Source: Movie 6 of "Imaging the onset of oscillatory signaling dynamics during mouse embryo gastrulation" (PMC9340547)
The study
The authors culture and film whole mouse embryos on a light-sheet microscope from gastrulation to early somite stages, and follow activity of the Notch target gene Lfng in living tissue.

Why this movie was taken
Most of the study uses LuVeLu, a transgenic Lfng reporter driven by a piece of regulatory sequence. This movie shows a second reporter, LfngT2A3xVenus (heterozygous), knocked into the endogenous Lfng locus, to check the transgene. Three linked Venus proteins carry NLS and PEST sequences. Venus fluorescence is cyan. Visceral endoderm, which overlies the mesoderm, is also autofluorescent, so not all signal is reporter. No drug treatment is mentioned. The embryo was imaged from the posterior side, starting at early allantois bud stage (about E7.5). Maximum intensity projections of one embryo: posterior view (top left), left side (top right), distal view (bottom left). The printed clock (hr:min) runs from 00:00 to 24:45. The exact frame interval is not stated (generally 10-20 min in this study). Scale bar 200 µm.

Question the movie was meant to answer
Where is the endogenous-locus Lfng reporter active in the embryo, and how does its signal change over time?

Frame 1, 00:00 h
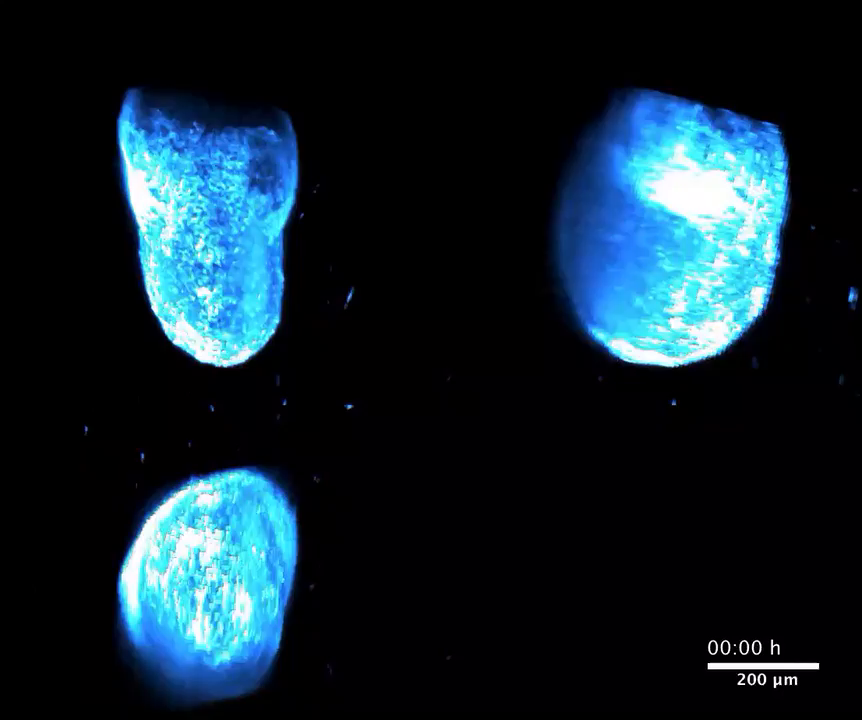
The embryo is a cup at early allantois bud stage, with epiblast lining the inside, an endoderm layer outside and new mesoderm spreading between them. Along the posterior midline, epiblast cells undergo epithelial-to-mesenchymal transition at the primitive streak, ingress, and migrate laterally and anteriorly as mesoderm. Lfng encodes a glycosyltransferase that modifies Notch receptors and tunes their response to ligand. As a Notch target, it takes part in feedback that, in presomitic mesoderm at later stages, oscillates with the segmentation clock. Venus made from the endogenous locus is sent to nuclei by its NLS and destabilised by PEST, so it should follow recent Lfng expression, smoothed by maturation and decay times. The experiment asks whether this locus shows activity before somites form, and whether that activity is steady, spreading or pulsatile.

At the start, grainy signal, probably including reporter-positive nuclei, covers the posterior side, including the midline where the streak lies, and reaches the distal tip. The left flank and distal rim are strongest. The saturated proximal patch on the left side could be largely autofluorescent visceral endoderm, so I would not yet call it Lfng. The anterior is dim, but it lies farthest from the detection side, so low expression there is unproven. One frame cannot show dynamics.

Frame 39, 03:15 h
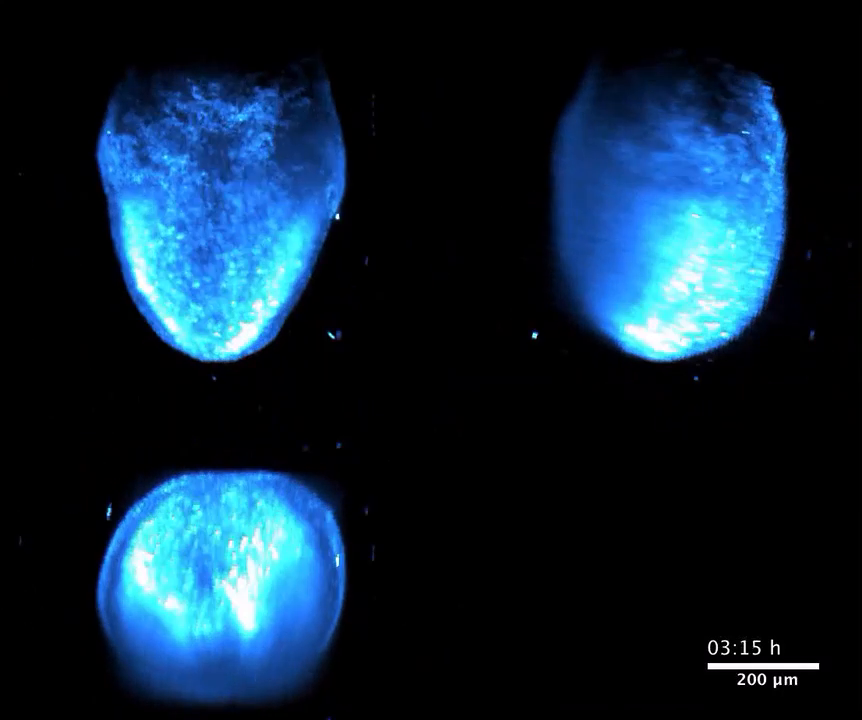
Lfng activity now resolves into two wings flanking the posterior midline, probably newly ingressed mesoderm, including future paraxial mesoderm. The right band emerges first and its left partner is distinct by about 2 h. Both then brighten to a maximum at 03:00 to 03:15, sharpen and converge toward the distal tip, leaving a slightly dimmer midline. They lie inside a thin, dimmer outer layer, as mesoderm beneath endoderm should. Rising Lfng transcription, Venus maturation and arrival of expressing cells could all strengthen them; these views cannot separate those. In a LuVeLu control embryo of this study, the whole posterior mesoderm is bright at the same bud stage, at the peak of one broad pulse before any bands. The wings could be part of such a pulse, but so far only a rise is visible.

The proximal left patch fades steadily, mostly within 2 h, along with much of the surface grain, so I attribute these mainly to autofluorescent visceral endoderm. The distal midline hardly dims, so its signal may include reporter in streak mesoderm as well as endoderm. Bleaching may add to the fading. The embryo broadens proximally, probably through growth, but it also rotates toward a symmetric posterior view, which adds to the apparent widening and left-right evening.

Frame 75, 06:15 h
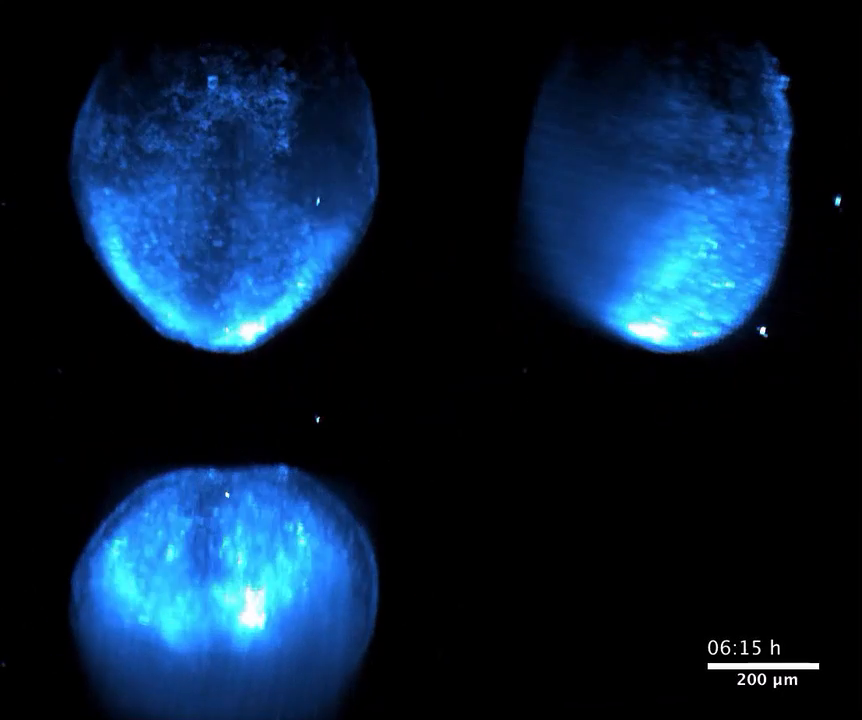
The mesodermal wings now run down from their 03:15 maximum and divide into clearer left and right territories, so Lfng activity has gone through one broad rise and fall. From about 04:45 a dim stripe opens along the posterior midline, where the streak lies. It becomes deeper and wider as the wings stay along the flanks and meet near the distal tip. This fits Lfng falling first in the streak while cells that have moved laterally keep it longer, although thinning autofluorescent endoderm could also expose the stripe.

The LuVeLu control embryo also dims from a broad peak and keeps lateral wings at this stage, so the decline is probably the end of an early Notch-dependent pulse in mesoderm. The surface grain fades too, so bleaching or spread over a larger embryo may contribute. The loss is not uniform: a focus at the distal end of the right wing stays intense, and even brightens slightly between 05:00 and 06:00 with no left counterpart. It is probably anterior paraxial mesoderm near the node, with its one-sidedness perhaps due to residual tilt.

The embryo widens by about a quarter, mostly proximally, probably from tissue growth and filling of the exocoelom. One rise and fall is a pulse; it does not show a repeating clock.

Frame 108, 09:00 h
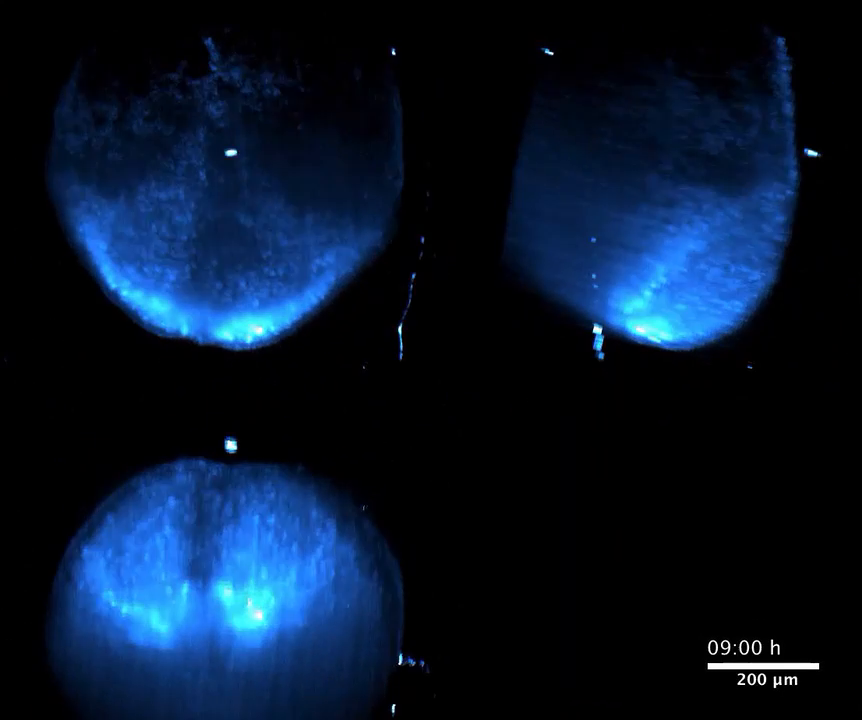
Lfng reporter activity is now concentrating in the anterior part of each mesodermal wing, probably where the earliest presomitic mesoderm lies. The sharp right focus fades into a smoother signal by about 08:00, when both wings reach their dimmest so far. Between 08:30 and 09:00 a short band then appears on both sides of the low-Lfng midline, while the posterior wings keep dimming. From the left side, it forms an oblique stripe along the anterior edge of the territory.

The rise is faint, only a few per cent of the displayed brightness and weaker on the left, but its appearance in the same region on both sides argues against simple bleaching. Renewed Lfng transcription could cause it, as could cells crowding together. In older embryos, Lfng combines a cycling domain in caudal presomitic mesoderm with a separately controlled stripe beside the next segment boundary (PMC2776510). This band may be an early version of either, but one small rise does not show oscillation, and no somite is visible.

The embryo widens by roughly 15% and its distal end becomes blunter, consistent with continued growth.

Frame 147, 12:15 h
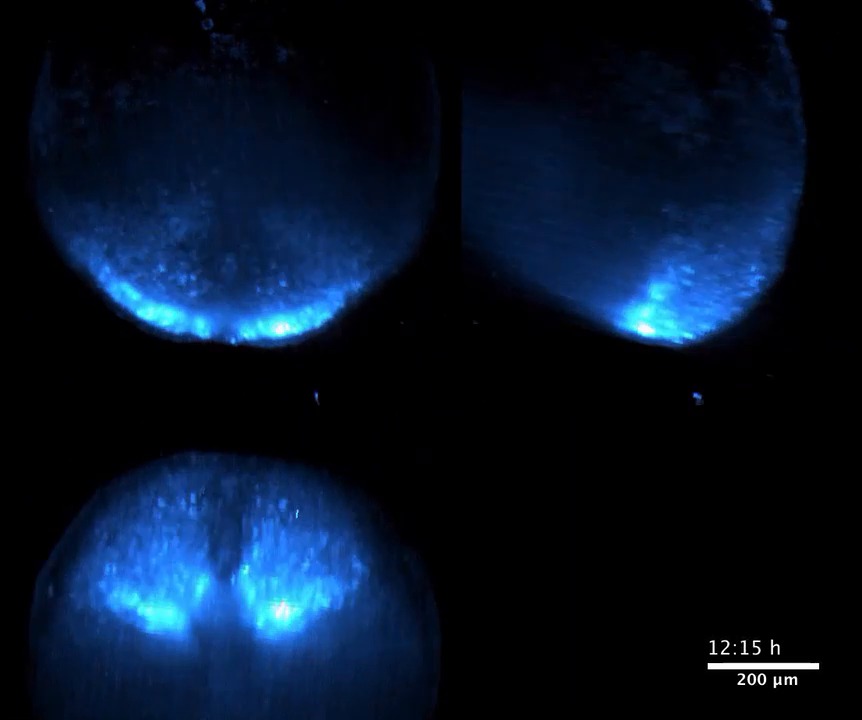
Lfng activity in the anterior mesoderm appears to go through a second round. The stripe seen at 09:00 loses its definition by about 10:00 to 10:30. By 11:00 each wing carries a broader, more even signal, and between 11:00 and 12:15 a compact band sharpens again at the anterior edge, on both sides together. Background haze changes near 11:45, but a global intensity shift would not by itself redistribute signal from a broad domain into a band.

The roughly 3 h spacing, and the narrowing of signal toward the anterior, resemble the presomitic waves of older embryos, whose clock period is about 2 to 3 h. That makes pulsatile Notch activity before visible somites more plausible than after the single rise, although two bands cannot establish a period, and cell crowding could still contribute.

The band is now shorter and more distal on the left flank, while the proximal wings dim. The low-Lfng midline also separates the two bands, probably at the node or emerging axial mesoderm. The embryo widens by another 15% or so.

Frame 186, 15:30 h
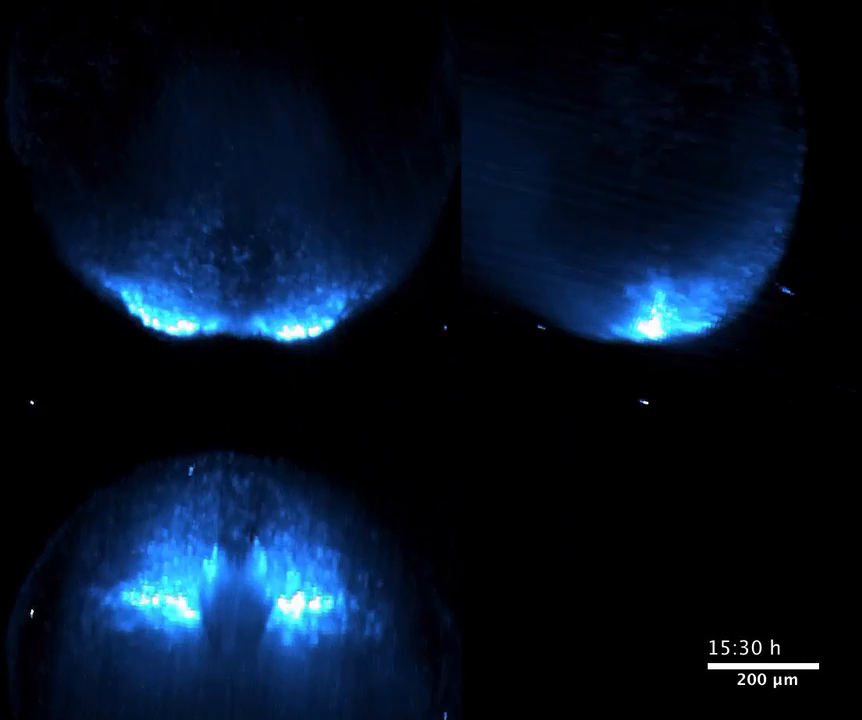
The anterior mesoderm seems to go through a third round of Lfng activity, again on both sides together. The 12:15 band loses contrast, more clearly in the left wing, and by 13:15 to 13:45 Lfng signal fills a broader patch. Cells then brighten as the domain narrows into a transverse band by 14:45, still sharp at 15:30. Three bands about 3 h apart strengthen the case for an early segmentation clock, though incomplete troughs fit Venus lag or imperfect synchrony.

The band is the brightest yet, so bleaching cannot explain the pattern; stronger Lfng transcription or tighter cell packing could. Dimmer reporter-positive tissue now lies anterior to it, as expected if successive bands form farther posteriorly, but no somite boundary is visible.

The low-Lfng midline widens anteriorly into a wedge as the distal surface flattens and dips, probably the node and emerging axial tissue. Narrow Lfng-positive strips along its posterior sides become more distinct and may be perinodal cells or medial presomitic mesoderm.

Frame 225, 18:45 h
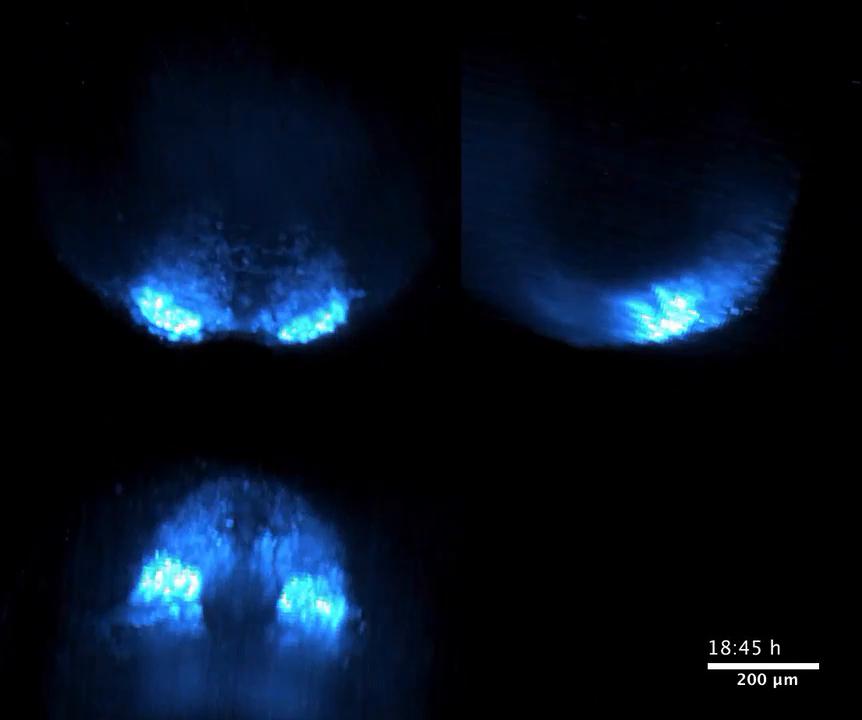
A fourth round of Lfng activity runs through both sides and forms behind the last band, as a clock-driven wave settling farther posteriorly would produce. The 15:30 band broadens by 16:00. From about 16:15 to 16:30 the leading signal in each wing steps roughly 30 to 40 µm posteriorly, clearest on the left as a row of bright cells along the wing's posterior edge. Both sides peak near 17:00, about 2.5 h after the third band, then dim, the left by 18:00 and the right by about 18:45.

By 18:45 the left block is already brightening again along its posterior edge, while an older, dimmer band persists anterior to it across a faint gap. The right still carries the fourth band, which has drifted anteriorly. The offset between the sides therefore fits a right wing running somewhat late, by much less than a cycle, though tilt could exaggerate it. Whether cells or a wave through them make the anterior drift needs cell tracking.

Presomitic mesoderm also becomes compact: each wing narrows from about 190 to 130 µm between 15:30 and 18:45 and becomes a block with a sharp lateral edge, as the embryo's outline narrows. Convergence and condensation of paraxial mesoderm, together with body folding, probably contribute, and denser packing would brighten the signal. The blocks may prefigure somites, but nothing here labels cell outlines, so a boundary could be missed. The strips flanking the midline fade, while the low-Lfng axial region and distal groove remain clear.

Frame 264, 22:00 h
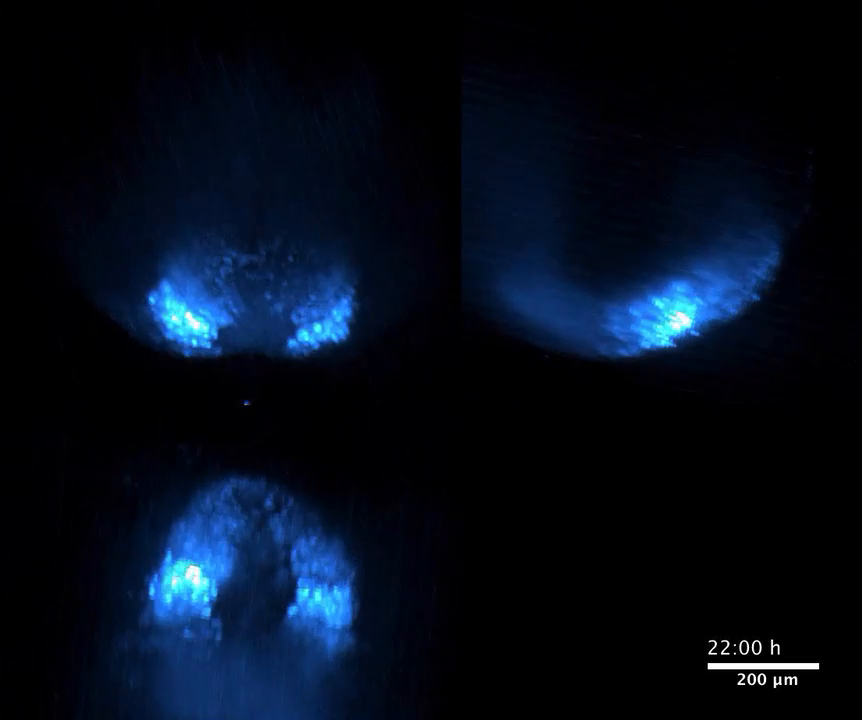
A fifth round of Lfng activity passes through both sides before the signal runs down. On the left, cells along the posterior edge of the block, already brightening at 18:45, reach a peak at about 19:15 to 19:45 while the older anterior band fades. On the right, the signal steps about 30 µm posteriorly at 19:15, and a row of cells there stays the brightest part of the column until about 20:45. This comes about 2.5 h after the fourth round. The right column as a whole keeps dimming, so its round shows as a relocation rather than a clear rise; greater depth or tilt may hide part of it. The left block dims by 20:15 to 20:45, as expected when Lfng transcription falls and unstable Venus decays. A small focus then forms in its medial part from about 21:15 and persists at 22:00, while the right stays weaker. This could be the start of a sixth round, but it is too weak and one-sided to count.

The paraxial mesoderm now forms two columns with steep medial and lateral edges. On the left, a faint Lfng-positive row lies just anterior to the bright block, across a dim gap. In another embryo of this study, with LuVeLu and labelled nuclei, somite clefts open just anterior to the reporter domain and leave a similar dim strip. The row here may therefore be tissue leaving the oscillating zone at a somite boundary, but without a nuclear or membrane marker the boundary itself cannot be seen.

The low-Lfng midline extends posteriorly as its flanking strips retreat, probably reflecting node regression and elongation of the axial mesoderm.

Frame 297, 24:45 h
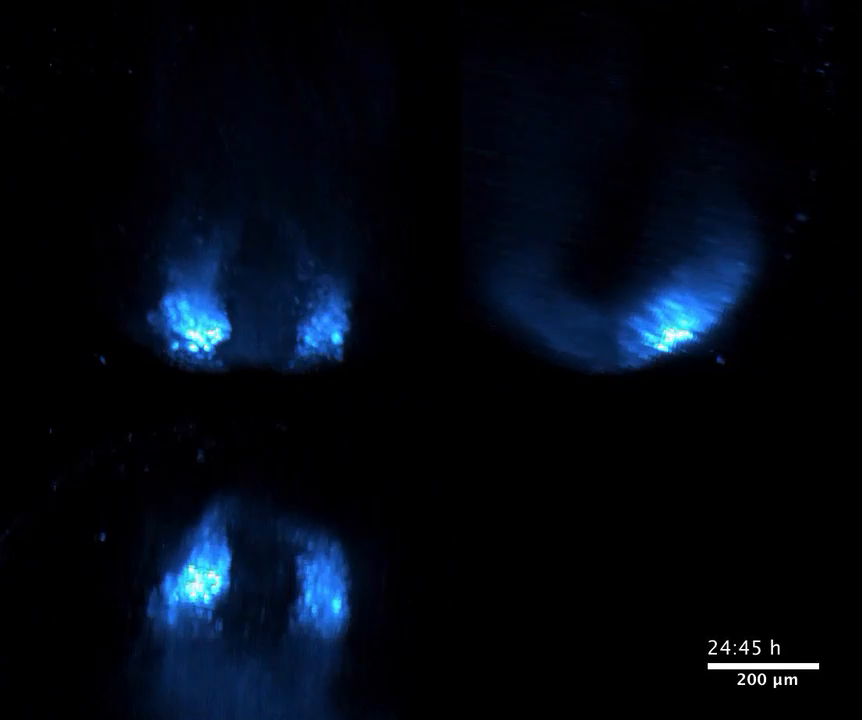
The left presomitic mesoderm holds its Lfng activity and draws it into a band, a probable sixth round, while the right does not clearly follow. Apart from a brief dip at 22:15 to 22:30 that also dims the background haze, and so is probably an imaging change, the left block stays at a steady brightness instead of rising. The change is in its pattern: the 22:00 focus persists, and by 24:45 individual bright cells line the block's anterior edge, as when earlier bands sharpened. The right column gains relative signal posteriorly from about 22:15, stretches lengthwise and keeps dimming without forming a band. The sides may be out of phase, but deeper position or tilt could also weaken the right. The dim gap anterior to the left block becomes less distinct, so any boundary there remains uncertain.

Between about 23:15 and 24:45, the posterior Lfng-positive bridge across the midline fades, leaving two separate columns. Axial elongation and node regression probably contribute, although the posterior contour also becomes lopsided, suggesting rotation.

Overall, the endogenous locus is active in mesodermal wings that rise and fall once, then in five successive anterior presomitic bands roughly every 2.25 to 3 h, with a possible sixth. The first is faint, and both sides share the timing of the others closely until about 18 h. This supports pulsatile Notch activity from before the first recognisable segments, although somite boundaries are not labelled here. Single-cell traces would be needed to establish oscillation.

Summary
Mesoderm leaves the primitive streak, spreads along both flanks, and becomes paraxial tissue. Lfng, a Notch target that modifies Notch receptors, is known from older embryos to cycle there with the segmentation clock. At 00:00, visceral endoderm autofluorescence partly masks the reporter. Lfng-positive wings flank the midline and are brightest at about 03:15, then run down to a low at about 07:45 as a low-Lfng midline separates them. This single broad rise and fall resembles the pulse in the study's LuVeLu embryos.

From 09:00, the anterior wings form paired bands that broaden and then sharpen again: faint at 09:00, then clearer near 12:00, 14:30 and 17:00. From about 16:15, each new band starts some 30 to 40 µm posterior to the last. A fifth round follows at about 19:30, and a possible sixth on the left from about 21:15. Venus lag and cell packing shape these changes, so they are not direct transcription traces. Meanwhile, the embryo grows, the wings become compact columns flanking Lfng-low axial tissue, and the posterior Lfng-positive bridge fades. No somite boundary can be made out, but nothing here labels cell outlines.

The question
The movie answers where clearly, and how activity changes fairly well. The endogenous Lfng reporter is active in posterior mesodermal wings, then most strongly in bilateral anterior presomitic mesoderm (09:00-24:45), with little signal in the midline once the early signal fades. It pulses once, then rises and falls in at least five rounds, roughly every 2.25-3 h. Repeated brightening on both sides argues against bleaching alone. LuVeLu embryos of this study (Movies 5 and 7) go through the same order of events, a broad pulse, faint bands, then stronger bands, so the knock-in supports the transgene. Early autofluorescence, faint first rounds, tissue movement and the one-sided last round leave the pulse's onset and the exact period uncertain, and this is one embryo.

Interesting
Left-right timing: from about 7 to 22 h, brightness changes on the two sides match best with a lag of 0 to 15 min. From about 18 h the right seems to run late, and by 24:45 only the left carries a band. The two clocks may drift apart. Low confidence, because tilt and depth could explain it. Test with multi-view imaging and depth-corrected single-cell traces in several embryos.

Domain narrowing: each wing spans about 220 µm at 12:15, but each block is only about 130 µm wide at 18:45. Lateral cells may switch off Lfng, or paraxial cells may converge. Narrowing is fairly certain, though projection and folding affect its size; the cause is unknown. Track cells with a ubiquitous nuclear marker alongside the reporter.

Persistent anterior signal: at 18:45, an older, dimmer band remains anterior to the new one on the left, across a gap. A similar dim strip lies next to somite clefts in the LuVeLu embryo with labelled nuclei (Movie 11). It may mark cells leaving the oscillating zone, or just slow Venus decay. Moderate confidence in the band, low in its meaning. Compare Lfng intronic RNA with Venus, and stain for Mesp2 and somite boundary markers.

